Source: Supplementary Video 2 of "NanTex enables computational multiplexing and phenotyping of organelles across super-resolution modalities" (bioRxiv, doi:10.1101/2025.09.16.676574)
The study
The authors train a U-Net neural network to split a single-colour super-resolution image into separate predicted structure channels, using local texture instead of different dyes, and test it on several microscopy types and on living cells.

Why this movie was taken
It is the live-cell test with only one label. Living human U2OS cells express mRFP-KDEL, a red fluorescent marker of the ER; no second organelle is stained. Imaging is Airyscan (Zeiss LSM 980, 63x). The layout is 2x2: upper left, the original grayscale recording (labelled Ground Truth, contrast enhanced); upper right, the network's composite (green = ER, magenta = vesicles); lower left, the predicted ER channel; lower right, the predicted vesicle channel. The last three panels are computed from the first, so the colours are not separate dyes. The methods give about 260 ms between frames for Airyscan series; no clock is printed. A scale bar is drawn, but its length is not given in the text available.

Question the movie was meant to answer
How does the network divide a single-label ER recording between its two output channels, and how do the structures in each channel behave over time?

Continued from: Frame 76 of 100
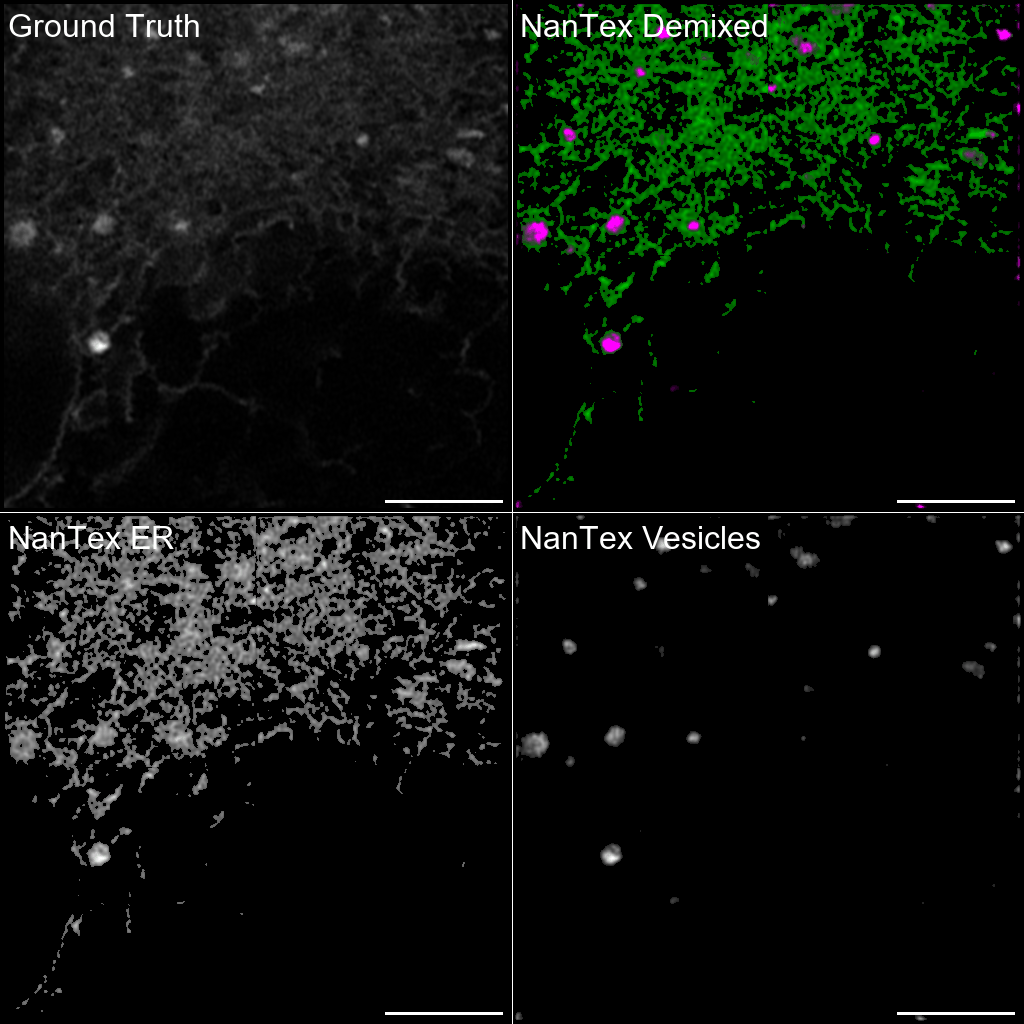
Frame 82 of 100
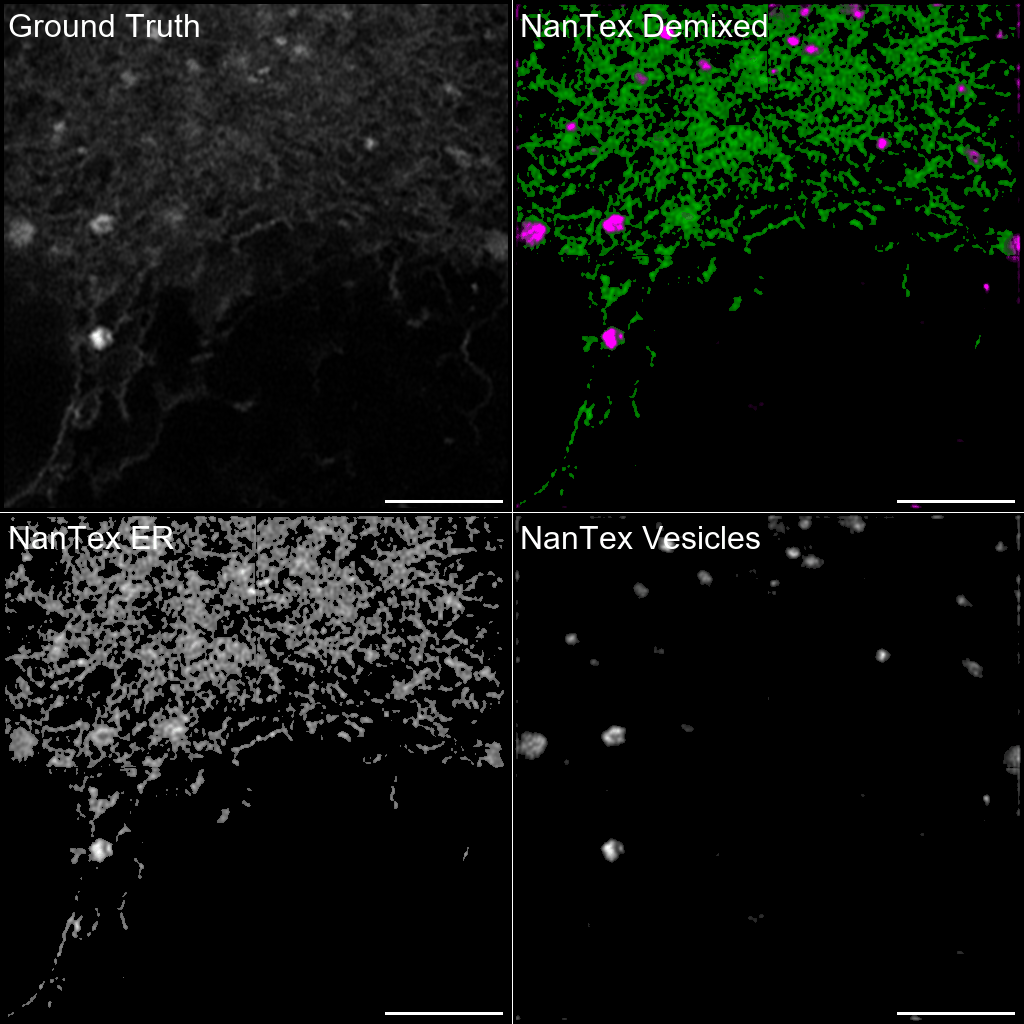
A compact body makes a sustained run over most of this 1.6 s interval. It enters at the field border opposite the rings and travels steadily into the dense ER by about three of its widths, without pausing or reversing, which fits motor transport along a microtubule better than diffusion. The stretched body beside its path fades early, and a larger diffuse one appears at the field border later, probably moving in or into focus.

The branched peripheral ER first looks better connected and then less so. Its link to the tubule beside the isolated body becomes a clear, straight limb past the middle of the interval, while the arm toward the hooked tubule stays traceable. Both are lost from view near the end, leaving a dim stem and side branch, so the polygon no longer looks enclosed. Junction release and tubule retraction could do this, but the dimming of the rest of the branch makes defocus at least as likely. The loop below the isolated body closes again, while the far-side partial loop relaxes into one smoother curved tubule, consistent with junction sliding.

The brightest body becomes a diffuse patch and largely loses its vesicle assignment at the end, while the ER prediction keeps it. Continued sinking out of focus explains this better than breakdown. The isolated body shifts slightly toward the dense ER, reversing its usual drift, and the rings stay nearly still.

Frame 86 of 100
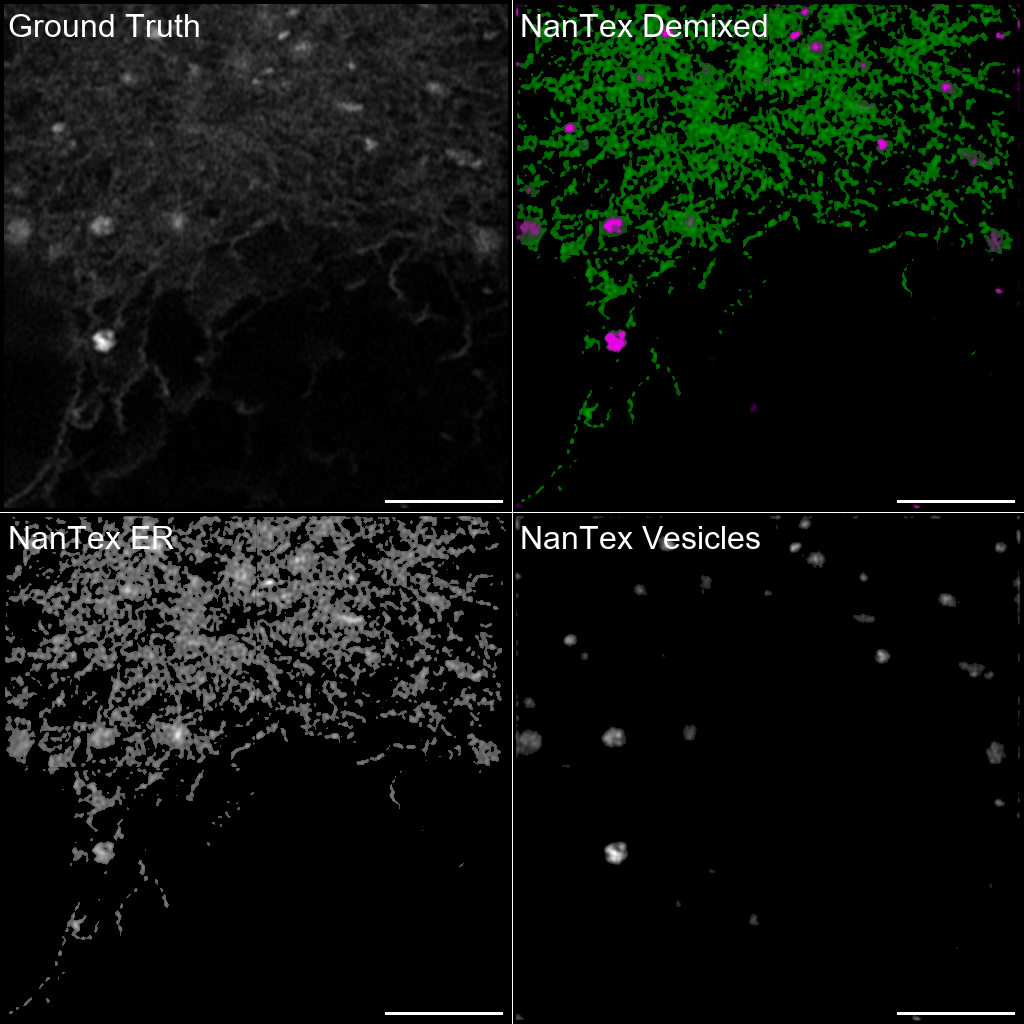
The peripheral ER looks reconnected after about 1.0 s. The tubule beside the isolated body now forks, its new limb reaching toward the branched tubule, and a strand from the dense ER again runs down toward the same branch, so the strands nearly enclose a polygon. Such quick recovery favours defocus over the junction release I considered earlier, although extension and refusion remain possible for the new limb. On the far side, the curved tubule shortens and kinks, as sliding or partial defocus would produce. The ER prediction picks up the fork mainly in the last two frames but misses most of the other strand.

The brightest body regains a compact signal and some vesicle assignment, supporting the view that it had sunk out of focus. Opposite the rings, the body that had been running inward nearly pauses and then moves on by about half its width, stop-and-go behaviour typical of motor cargo, and the large border body moves inward by about half its width. Within the dense ER, an elongated body appears abruptly midway, then stays nearly in place; it probably rose into focus or turned, and is classed first as ER, then as both. The isolated body creeps outward again.

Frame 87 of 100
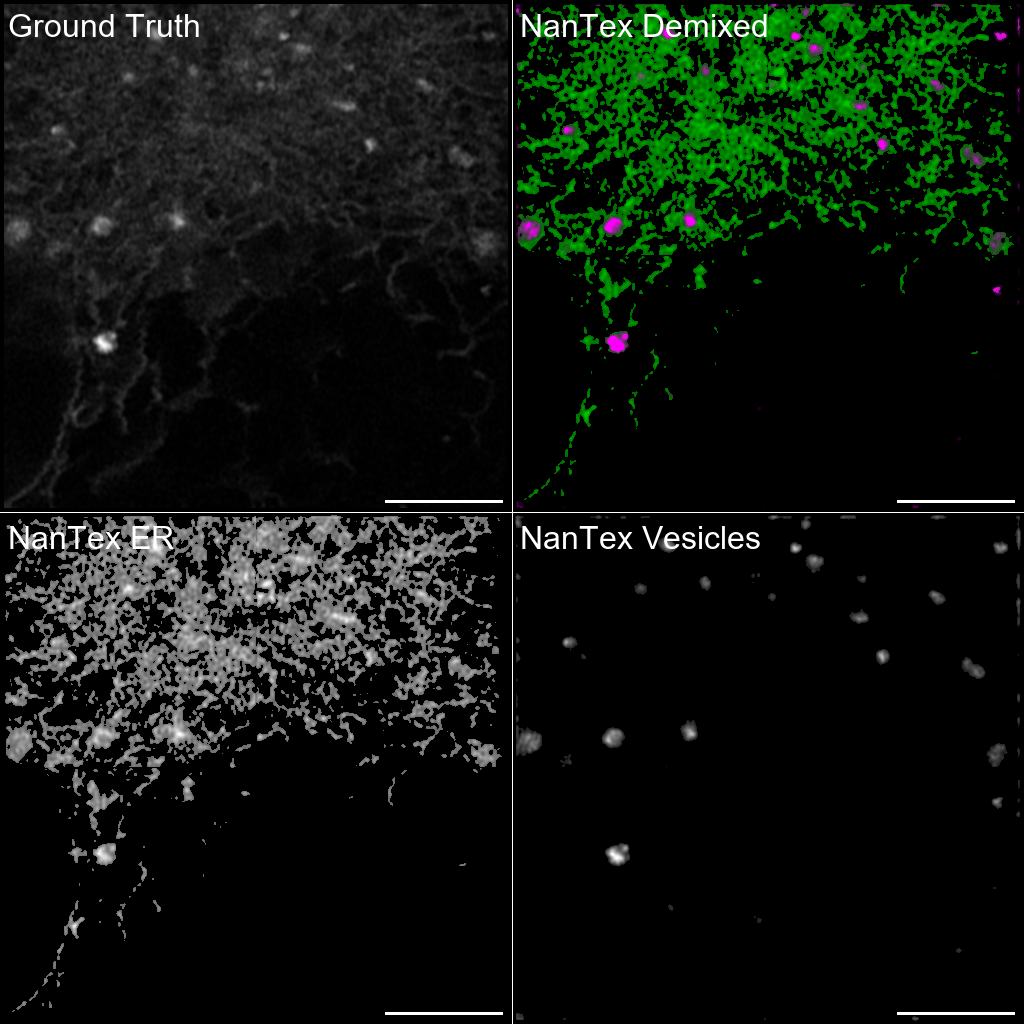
The brightest body recovers further within this single interval of about 0.26 s. Its mRFP-KDEL signal becomes more compact and intense with little displacement, and its vesicle assignment rises sharply while the ER prediction still includes it. This again supports a return to focus rather than refilling with marker.

Deeper in the dense ER, the small body that has been travelling inward from the field border advances about another width toward the ring side and dims. Alone, one step could be diffusion, but it continues a run in the same direction that has lasted over two seconds, so motor transport is the better reading. The neighbouring elongated body barely moves but gains vesicle assignment. The rings and isolated body stay nearly still.

In the peripheral ER, the strand toward the branched tubule remains traceable and the new fork persists, so the reconnection holds briefly. The ER prediction nevertheless loses much of the fork's new limb and the loop below the isolated body, reflecting weak signal rather than tubule breakage.

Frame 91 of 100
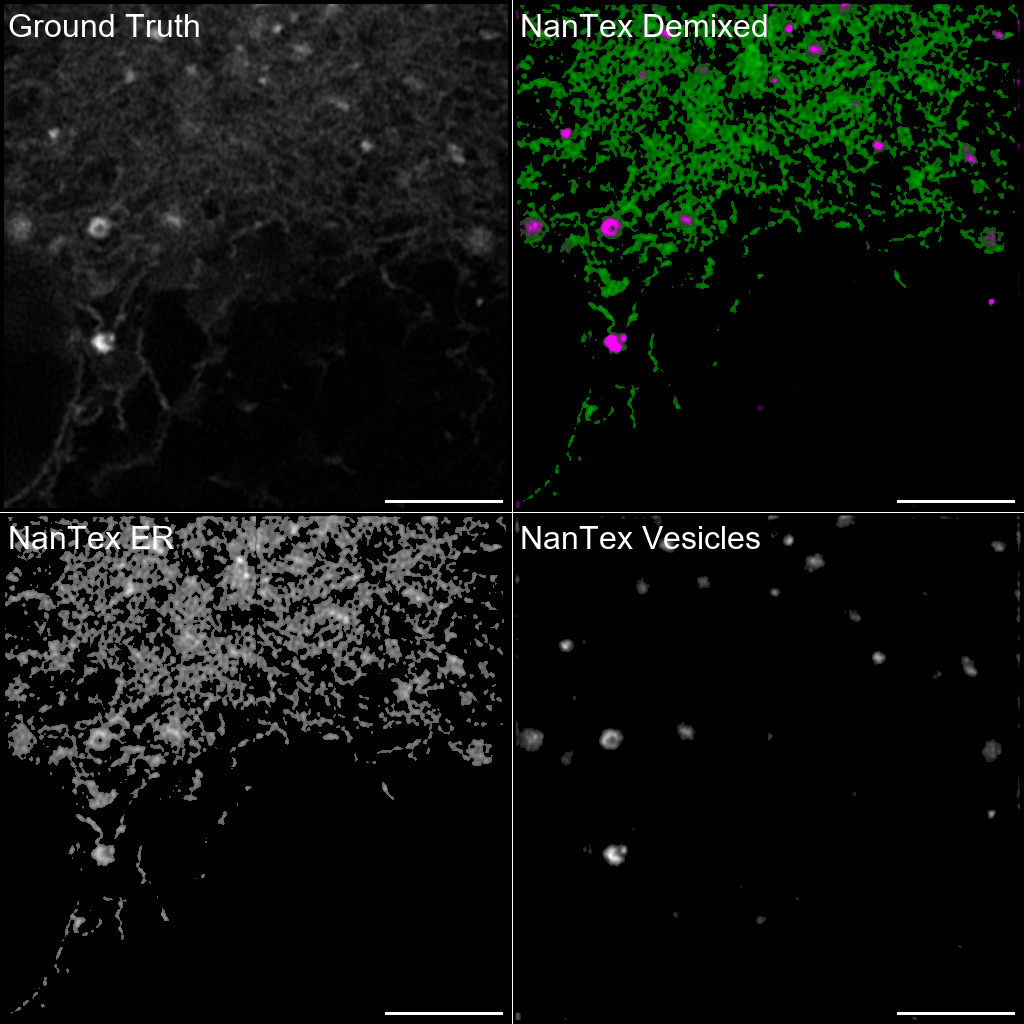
The peripheral ER near the isolated body switches connections over about 1.0 s. The tubule beside that body pulls nearly straight and now meets the branched tubule, so with the strand from the dense ER it appears to enclose the polygon that was almost closed before. The fork's other limb no longer joins it and seems linked to the small loop instead; in the ER prediction this switch falls mainly in the last interval. A junction sliding or releasing under tension and re-fusing would fit, though focus could hide a remaining link. Two strands from the dense ER now converge on the isolated body, which hardly moves; this again favours a tether, without proving contact.

The inner ring's core becomes distinct in the last two frames, and both predictions reproduce the hole. With little displacement, this suggests tilt or refocusing rather than emptying. The brightest body instead spreads, dims and loses vesicle assignment, so its recovery was brief, again consistent with focus changes. The elongated body in the dense ER also dims nearly in place.

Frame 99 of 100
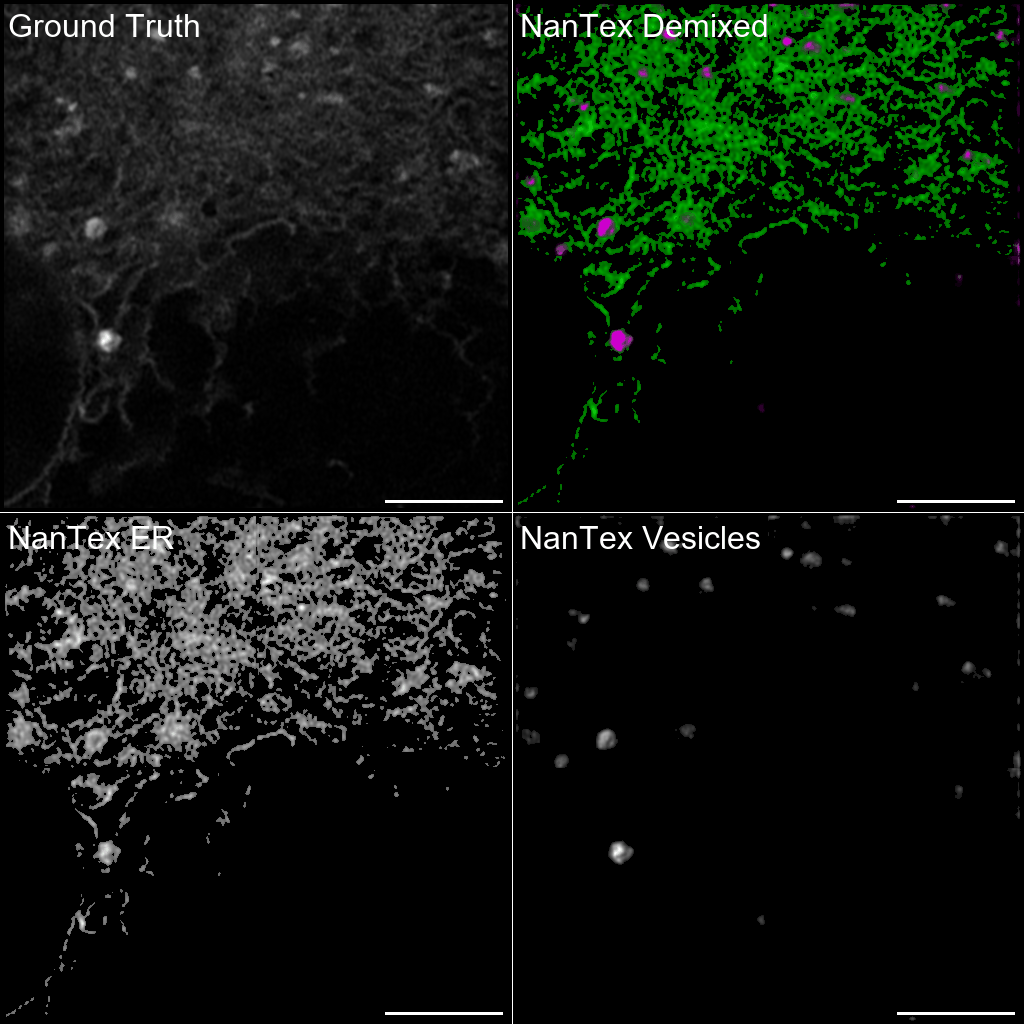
The peripheral ER loses its latest connection within about 2.1 s. The nearly straight tubule beside the isolated body stays joined for about a second, while the branched tubule at its end curls into a small loop. A gap then opens, the straight tubule kinks near its far end, and the branched tubule blurs into haze, so the polygon no longer looks closed. Junction release or sliding fits the gap and kink, while the haze points to defocus as well. In other mammalian cells, tubules retract often but rarely break midway [PMC5021524]. Along the dense margin, by contrast, short pieces become one long curved tubule, and on the far side another strand becomes traceable. Extension, fusion or refocusing could explain both; the ER prediction follows the first but mostly misses the second.

The isolated body stays near its two converging strands and shifts only slightly, still compatible with a tether; its small side lobe is no longer distinct. The inner ring's core fills in again, consistent with tilt or focus, and the brightest body remains a diffuse patch assigned mainly to ER. The large border body opposite the rings reverses: it backs outward by over half its width early on and then stays cut off at the field border. Deep in the dense ER, several tiny bright spots gather beside one compact body; clustering, break-up or spots rising into focus could all look like this. Texture therefore still separates compact bodies best, but the assignment changes with focus and does not establish identity.

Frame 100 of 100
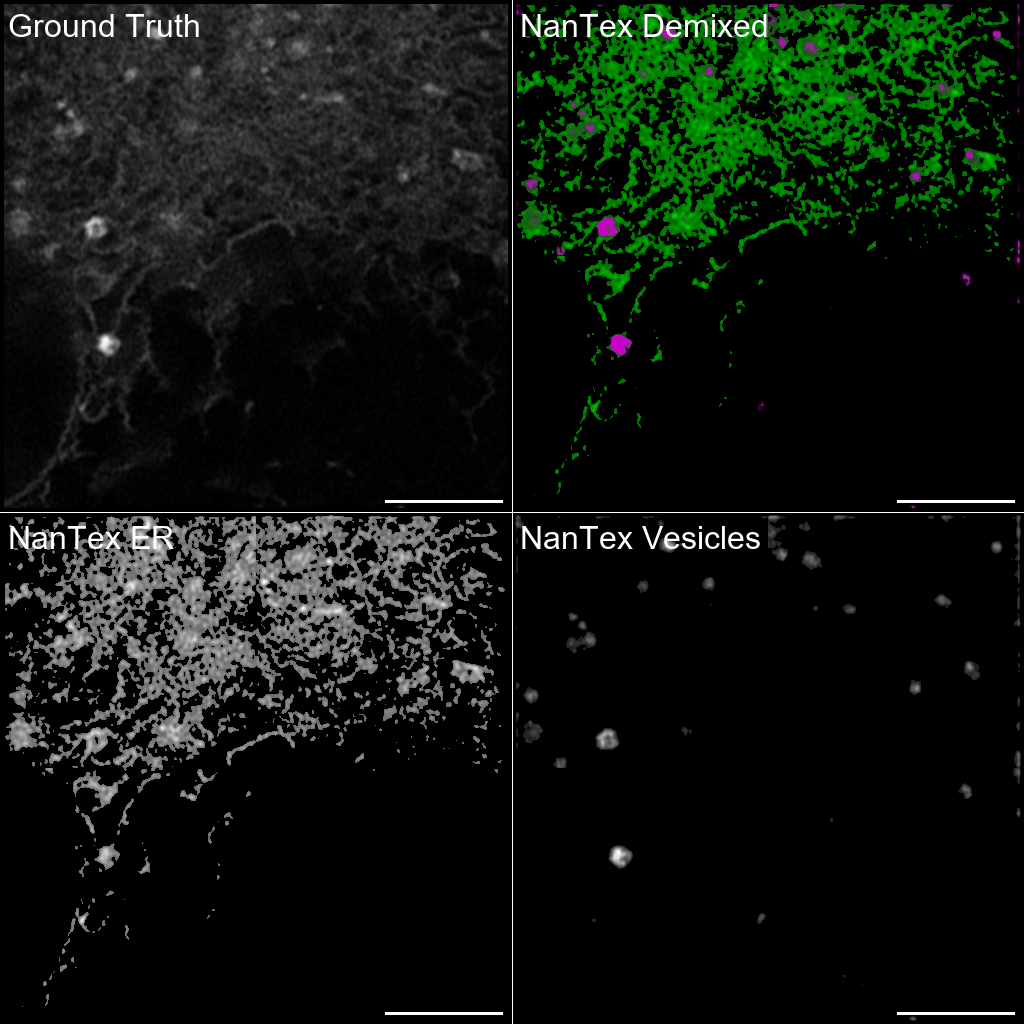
The ER and its round bodies make only small local adjustments in this last interval of about 0.26 s. The isolated body steps about a fifth of its width farther outward while its two strands from the dense ER persist, as a flexible tether would allow; contact remains unproven. The inner ring's core becomes distinct again almost in place, supporting tilt or refocusing over emptying and refilling, and the brightest body stays diffuse and loses more vesicle assignment.

The long curved tubule at the dense margin holds its shape. The far-side strand that had just become traceable fades into haze, so it was more likely passing through focus than newly extended. The branched tubule sharpens into a longer downward strand, which could be refocusing or sliding.

The ER prediction follows the marginal tubule but loses the outer end of the long peripheral one, still continuous in the recording. To the end, texture separates compact bright bodies from dense ER, yet misses weak tubules and cannot settle what the bodies are.

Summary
This U2OS cell's ER is a dense network continuous with sparse peripheral tubules. In other cells, such tubules are shaped by curvature proteins, pulled along microtubules and fused by atlastins [PMC5021524]. mRFP-KDEL reports the ER and also concentrates in round bodies of unknown identity.

Over about 26 s, the dense ER keeps its position while peripheral tubules rearrange within seconds. An arc joins a branched tubule by about 16 s, touching a neighbouring tubule on the way, connects toward a hanging tubule by 19 s, looks disconnected at 21 s and reconnected at 22–23 s, then opens again by about 25 s. Extension, fusion and junction sliding fit, but focus changes explain part of this.

The bodies move independently, in two styles. A few make long directed runs: one enters and stops (1–3 s), one crosses about six of its widths toward the dense margin (9–11 s), and another travels a similar distance inward from the border (20–23 s). These fit motor transport. The others make short steps. The brightest reverses repeatedly until about 19 s, then becomes diffuse, probably out of focus. The isolated body dips inward, moves outward by about two widths by 10 s, then nearly stops, while two ring-like bodies stay within about one width. Tethering or ER tugging is plausible, but neither motors nor contacts were imaged.

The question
The movie answers this partly. The network sends most compact bright bodies to the vesicle channel and the dense mesh to the ER channel (frames 1, 23, 53, 82, 100). The split is not exclusive: in frames sampled throughout, about 80–90% of the vesicle-channel area is also kept in the ER channel, and assignments change with brightness and focus. The outer ring switches repeatedly, and the brightest body becomes mainly ER once diffuse (82, 100). Weak tubules continuous in the recording become fragments or vanish, and straight seams at the panel midlines suggest tiled processing contributes. Each frame appears scaled to its brightest point, so slow changes in overall ER brightness are not evidence of growth. Vesicle-channel bodies move individually; ER-channel tubules bend and reconnect, but their gaps often are not biological. Without a second label, accuracy and organelle identity cannot be established.

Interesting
1. The marker-rich bodies include solid and ring-like forms, whose cores blur or clear within seconds (frames 1, 53, 91, 100); even the brightest body shows a dim core for a time (5–11). They could be lysosomes or autophagic bodies holding mRFP, which is stable there [PMC9385206], ER whorls, or ER around another organelle. Their presence is clear; their identity is not. LAMP1 and LC3 labels, an ER membrane marker, FRAP and correlative electron microscopy would separate these options.

2. The isolated body moves outward in small steps and then stalls, with one ER strand beside it from about frame 62 and two converging on it late (91–100). ER contact may restrain or pull it; in other cells, SNX19 tethers endolysosomes to the ER and lowers their motility [PMC8316374]. Confidence in the movement is high, in a tether low. Fast volumetric imaging with contact-site reporters, nocodazole and laser cutting of the strands would test this.

3. The polygon near this body appears to close and reopen within seconds (73–99). This could reflect rapid junction fusion and sliding; confidence is moderate for remodelling, low for fusion. Volumetric imaging of ER membrane with atlastin depletion, and photoactivated lumenal marker to test continuity, would separate this from defocus.

